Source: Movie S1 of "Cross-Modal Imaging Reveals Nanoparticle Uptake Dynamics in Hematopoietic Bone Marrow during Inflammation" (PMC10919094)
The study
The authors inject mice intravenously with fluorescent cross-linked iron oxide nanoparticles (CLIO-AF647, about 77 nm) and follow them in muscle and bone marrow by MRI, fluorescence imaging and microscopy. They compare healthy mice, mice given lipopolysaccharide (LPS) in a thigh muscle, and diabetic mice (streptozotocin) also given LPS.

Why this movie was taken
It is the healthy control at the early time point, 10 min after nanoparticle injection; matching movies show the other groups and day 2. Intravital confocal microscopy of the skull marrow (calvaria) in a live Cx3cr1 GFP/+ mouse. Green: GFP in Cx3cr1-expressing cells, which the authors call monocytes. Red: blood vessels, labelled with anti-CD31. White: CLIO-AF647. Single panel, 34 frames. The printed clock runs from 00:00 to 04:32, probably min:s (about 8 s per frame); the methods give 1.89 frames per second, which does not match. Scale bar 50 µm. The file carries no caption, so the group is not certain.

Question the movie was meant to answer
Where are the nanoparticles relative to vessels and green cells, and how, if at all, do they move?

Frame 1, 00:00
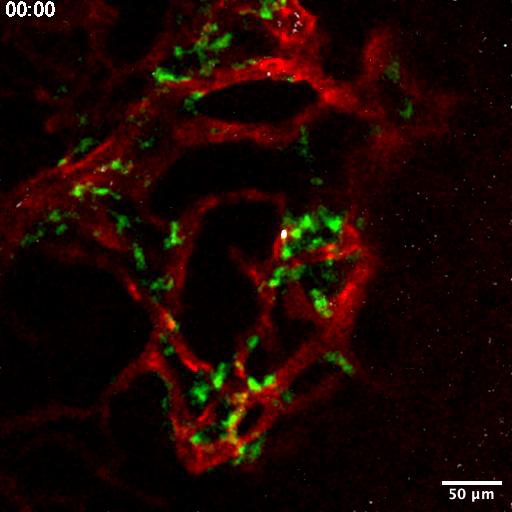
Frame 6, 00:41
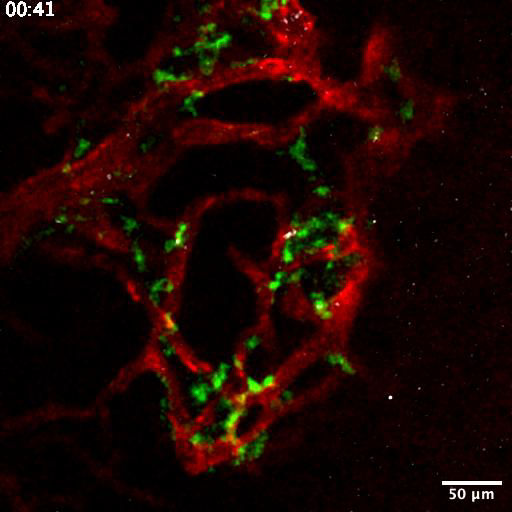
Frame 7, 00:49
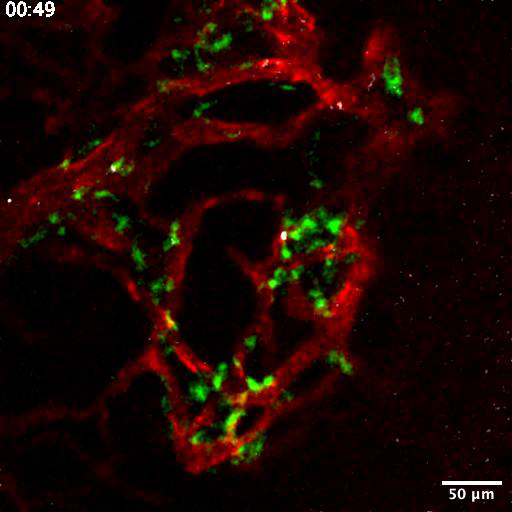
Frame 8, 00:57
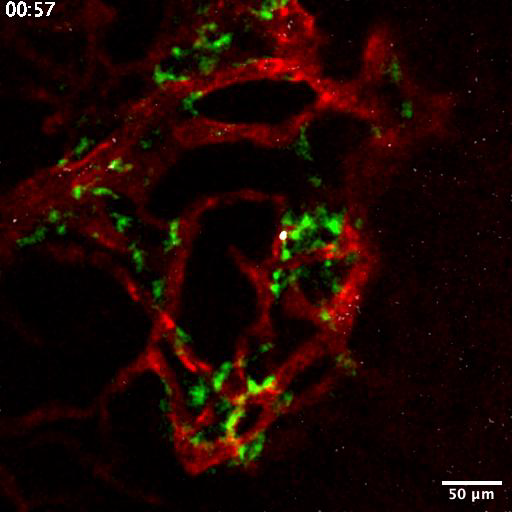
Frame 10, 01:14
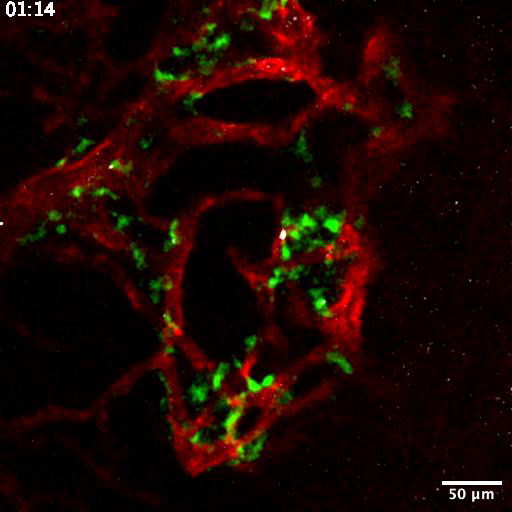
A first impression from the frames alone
A GFP cell appears to draw in a captured CLIO spot within about 40 s. Frames: a CLIO spot lies about 14 µm from the cell centre at 00:08, overlaps the cell by 00:24, and is about 7.5 µm away by 00:49 with the cell almost still. It then stays at the same end of the cell to 04:32 and moves with it through body-motion jumps. Inference: a process or membrane contact captured an aggregate and retracted. This looks like a live capture event in an uninflamed animal, not just a static co-localisation. Alternatives are two different spots in successive frames, or material settling by flow onto a passive cell.

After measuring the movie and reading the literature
Marrow cell seems to reel in a nanoparticle
In one green marrow cell of a live, apparently healthy mouse about ten minutes after injection, a bright nanoparticle spot lying on a thin extension moves about 7 µm towards the cell body within 50 seconds as the extension disappears, and then stays with that cell for the rest of the movie.

This is one event in one cell. The decisive tests (raw channel, faster z-stacks, membrane label, actin blocker) cannot be run on this file, and no convincing repeat was found in five other movies.

A green (Cx3cr1-GFP) cell lies over the left vessel of skull marrow, in a mouse presumed uninflamed, 10 minutes after nanoparticle injection. The first reader saw a nanoparticle spot approach the cell and stay. That is correct. In the cell's own frame of reference the spot goes from about 7.5 to 15 µm along the cell axis over frames 1-7 and remains there: 7.7 µm against a later scatter of 0.87 µm, at about 7.6 µm per minute. Neighbouring tissue hardly moves except in frame 6, a body-motion frame. When the cell jumps in frame 16, the spot, though dim, is still at its end.

The new evidence is a faint green bridge between spot and cell in frames 1-5 that is lost afterwards, with no overlap of values. None of 326 sampled points of similarly dim green elsewhere does the same, and sharpness and total green are unchanged, so focus is an unlikely cause. Most cell-free nanoparticle spots show almost no residual green, so colour bleed is unlikely too. The simplest reading is an aggregate held on a thin process that shortens.

Some measurements cut the other way. Frame 4 shows two peaks. The final site gains signal in frames 3-5 while the start site fades, and brightness swings fourfold. Two aggregates on one cell therefore remain possible. The largest step also follows the frame-6 jump. Flow is a poorer rival, since particles in controls reach roughly 8 µm/s.

The interpretation goes too far in one respect: the spot is present in frame 1, so capture was not filmed. Internalisation, active force and position inside the vessel are untested.

The cell-anchored test finds 1 of 4 sites here, 0 of 18 in files 003-005, and no clear excess over time reversal in 006-007.

The source paper (text, Fig 8, Fig S4) does not report the event, and says day-0 particles had not yet colocalised with green cells. Three stable nanoparticle sites beside green cells in this movie modestly qualify that. Scavenging and long retention of beads by Cx3cr1-GFP monocytes in resting kidney vessels, with mobile filopodia, is known (PMC3898614). What is left is a new case, in marrow with iron oxide nanoparticles, of known behaviour.

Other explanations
1. Two aggregates on the same cell: the outer fades while one at 15 µm brightens. For: two peaks in frame 4 (10.8 and 15.0 µm); final site gains CLIO in frames 3-5 as the start site fades. Against: the main peak itself moves from 7.5 to 10.8 µm before frame 7; the second peak is not resolved in frames 5 and 6; another persistent spot (173,241) is also doubled in frame 4, so motion within the frame may be to blame, though the direction differs. About 20%. It would still leave the lost green bridge.
2. Aggregate pushed by flow or rolling onto a passive cell. For: the cell lies over a vessel and transient CLIO spots pass. Against: 0.13 µm/s against roughly 8 µm/s mean maximum track speed in controls (Fig 8C); the bridge vanishes. About 8%.
3. Focus or tilt change, or a mechanical snap at frame 6. For: frame 6 is out of register and the largest step follows it. Against: about 3 µm of the move precedes it; sharpness and total GFP are unchanged. About 6%.
4. Noise, drift, channel shift or compression bleed: excluded as the main cause. About 1%.

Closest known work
Nearest opened: PMC3898614 (Carlin 2013, passages opened). Crawling Cx3cr1-GFP Ly6C-low monocytes in uninflamed kidney vessels scavenge 0.2 and 2 µm beads and 2 MDa dextran, and carry cargo for over 25 min; mobile filopodia are reported in dermal and kidney vessels. Same: reporter, steady state, live uptake and retention, filopodia. Different: kidney, crawling cells, other cargo. Left as new: skull marrow, iron oxide nanoparticles, and inward movement of cargo together with loss of a process, which the passages read do not describe.
PMC12834011 (2026 review, passages opened): repeats only the source paper's slowdown and accumulation.
Not opened, search abstracts only: PMC4961461 (skin perivascular macrophages extend protrusions and capture blood-borne macromolecules); PMC6131296 (intravital clearance of calciprotein particles); PMC3184946 (human monocyte subsets and iron oxide particles including CLIO-680 in vitro).

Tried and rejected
- Automatic track linking in all six movies missed the target itself, so its null result does not count; replaced by the cell-anchored test, which finds it.
- Repeats in files 006 and 007: forward hits no clear excess over time-reversed. The bright spot in file 007 near (204,134) comes from elsewhere in the vessel and is gone by frame 22.
- File 004: a CLIO spot sits at the end of a GFP cell without moving inward while a CLIO-positive red body drifts past.
- Compression bleed as the source of the green process: rejected. One exception is a spot at (77,180) in frame 2 (max 42, ring 17), which lies close to a green cell.
- Focus change as the source of the lost process: not supported.

